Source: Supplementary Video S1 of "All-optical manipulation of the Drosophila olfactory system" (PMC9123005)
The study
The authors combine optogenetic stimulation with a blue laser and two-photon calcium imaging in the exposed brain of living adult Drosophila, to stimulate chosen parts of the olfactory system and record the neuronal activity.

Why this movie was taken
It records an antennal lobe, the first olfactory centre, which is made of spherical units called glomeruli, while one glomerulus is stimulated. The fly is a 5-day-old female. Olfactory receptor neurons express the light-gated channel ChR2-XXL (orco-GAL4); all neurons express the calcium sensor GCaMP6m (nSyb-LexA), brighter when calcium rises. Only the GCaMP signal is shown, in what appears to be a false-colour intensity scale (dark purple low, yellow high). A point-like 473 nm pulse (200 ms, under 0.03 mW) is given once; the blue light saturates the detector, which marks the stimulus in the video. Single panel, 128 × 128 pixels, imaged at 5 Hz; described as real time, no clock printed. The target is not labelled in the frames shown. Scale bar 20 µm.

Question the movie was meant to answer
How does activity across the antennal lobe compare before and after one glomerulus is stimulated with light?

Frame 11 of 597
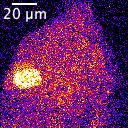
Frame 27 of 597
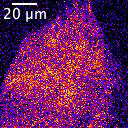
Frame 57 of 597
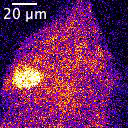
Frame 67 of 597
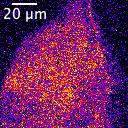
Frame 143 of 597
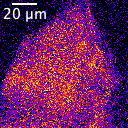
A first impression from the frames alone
The target's bursting already speeds up before any blue light. Using the burst times in the notes (5 Hz), the eight gaps between about 1.8 and 26.6 s average about 3.1 s. The nine gaps from there to the first pulse average about 2.3 s and include all gaps below 2 s. The baseline therefore may not be stationary, and the claim that light roughly doubled the rate rests on a pooled median of 2.7 s. Part of the later speed-up could continue this trend. One possible cause is slow accumulation of open ChR2-XXL under the two-photon imaging laser, because a channel that closes over tens of seconds integrates weak excitation. Drifting odour or arousal are alternatives. The sample is small, so chance is possible.

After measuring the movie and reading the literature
Possible pre-light burst speed-up remains unproven
Before any blue light, one bursting unit in a fly's smell centre shows shorter gaps in the second half of its 16 measured gaps, but with one fly this cannot be told apart from ordinary irregular bursting, and the suggested cause, the imaging laser, was never tested.

What could not be tested comes first: there is one fly, one glomerulus and one pre-light period, and no recording without flashes, without opsin or at another laser power. No cause can be assigned.

Before any blue light, a glomerulus at the edge of the antennal lobe bursts on its own. I measured 17 clear bursts, hence 16 gaps, between frame 1 and the first flash at 239. The first reader's numbers are right: 3.09 s then 2.27 s on average at 5 Hz, with 4 of 4 sub-2-s gaps late. 

Whether this is a speed-up is undecided. A half split gives p 0.038 two-sided, and 0.019 if a shoulder at frame 199 is counted as a burst. That split was chosen after looking; without the shoulder, correcting for the choice gives 0.09 to 0.19. The rank trend gives 0.08 to 0.17, and weaker without the first gap. Bursts per equal quarter are 4, 4, 5, 4, but 4, 3, 6, 4 with slightly different edges. These tests are weak: a true 27% shortening would be detected only about 28% of the time and a halving about 74%. A strong ramp is unlikely; a modest one is possible. Burst height falls and the target's trough rises, so brightness is not fully stationary.

The imaging laser at 940 nm is a reasonable suspect, since 920 nm scanning raised firing in mouse neurons with another blue opsin. The target's trough and area g2 rise before light, which fits; two other areas dim, which does not. With imaging still running, gaps lengthen between flashes 2 and 3 (9 gaps, p 0.03) and the target ends silent with its lowest trough. Flash-driven desensitisation could also explain that, so the laser is unlikely rather than excluded.

The caution about the baseline is worth keeping. The first 7 post-flash gaps are 2.2 times shorter than all pre-light gaps, 1.7 times shorter than the late 8; all 13 are only 1.25 times shorter by medians. With a trend term the step is borderline (t -2.05). A transient change at the flash probably survives, since late 8 versus all 13 gives p 0.027.

The paper reports the spontaneous bursting, and Fig. 4d shows only the last 10 s with four bursts. Supplementary pages show another recording. The movie has three flashes, and its true rate is nearer 6 Hz. Irregular bursting is the best single explanation, at about 60%.

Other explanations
1) Build-up of open ChR2-XXL under the 940 nm laser: about 10%. Deciding tests (no-flash runs, several powers, opsin-free flies) cannot be run here. FOR: blue-sensitive opsin imaged at 940 nm, slow closing (established knowledge); 920 nm scanning raised firing in mouse neurons with another blue opsin; target trough rises (p 0.013), and g2 rises from frame 21 (rho 0.61, p 0.003) and still from frame 61 (0.60, p 0.012); g3 (p 0.029) and top (p 0.034) rise from frame 21 but not clearly from 61. My first report understated this: 4 of 6 other areas slope up from frame 21. AGAINST: 2 of 6, upper-left and left edge, dim clearly (-0.82, -0.71); the low area shows no significant rise (p 0.42). With imaging continuing, gaps lengthen between flashes 2 and 3 (9 gaps, rho 0.71, p 0.03), and the target is silent after a small event near 565 with its lowest trough, 105.9. Flash-driven desensitisation could hide a laser effect there, so this is not a refutation.
2) Settling, arousal or odour: about 15%. FOR: upper-left glomerulus starts bright and decays over 10-20 frames; burst height declines. Fig. S3 shows a whole-brain trace from another recording that wanders by roughly -6 to +16% before light, rising then falling (read by eye). AGAINST: no independent measure.
3) A real intrinsic speed-up: about 10%. Same data for and against as the trend.
4) Imaging or counting artefact: about 5%. Drift 0.3 px or less, no duplicated frames; background outside the lobe falls slightly (31.1 to 30.0), opposite to the rising areas. The 199 shoulder matters for the p value.

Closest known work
PMC9123005 (source, opened): same recording, spontaneous oscillation reported, no gap trend. Nearest for the proposed cause is PMC8177884 (opened): 920 nm raster scanning raises spontaneous firing of stCoChR neurons in mouse cortex, 1100 nm does not; same crosstalk idea, different opsin and species; no slow ramp in the passages read. PMC12831606 (opened): 920 nm imaging reduces later photostimulation responses of C1V1 cells; same concern, opposite sign. PMC12062127 (opened): spontaneous calcium transients in cultured fly projection neurons, sampled every 4 s, no opsin. PMC5988719 (abstract only): Orco-dependent basal activity in larval receptor neurons. Left as new: only a possible within-recording pace change in one adult glomerulus, not established here; I found no report of one in ten searches.

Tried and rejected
Half split alone, rejected as post hoc. Peak-based instead of half-rise gaps: same result. Counting the 199 shoulder strengthens the half split to p 0.019 two-sided, and that variant was not corrected for split choice. Equal-time counts as decisive evidence, rejected: edge-sensitive and low power. The 94% power figure, replaced with CV 0.30 values. False-colour inversion with a Fire table failed (median residual 46.7, one mis-timed onset) and was not used. Burst height does not follow the preceding gap (rho -0.01).

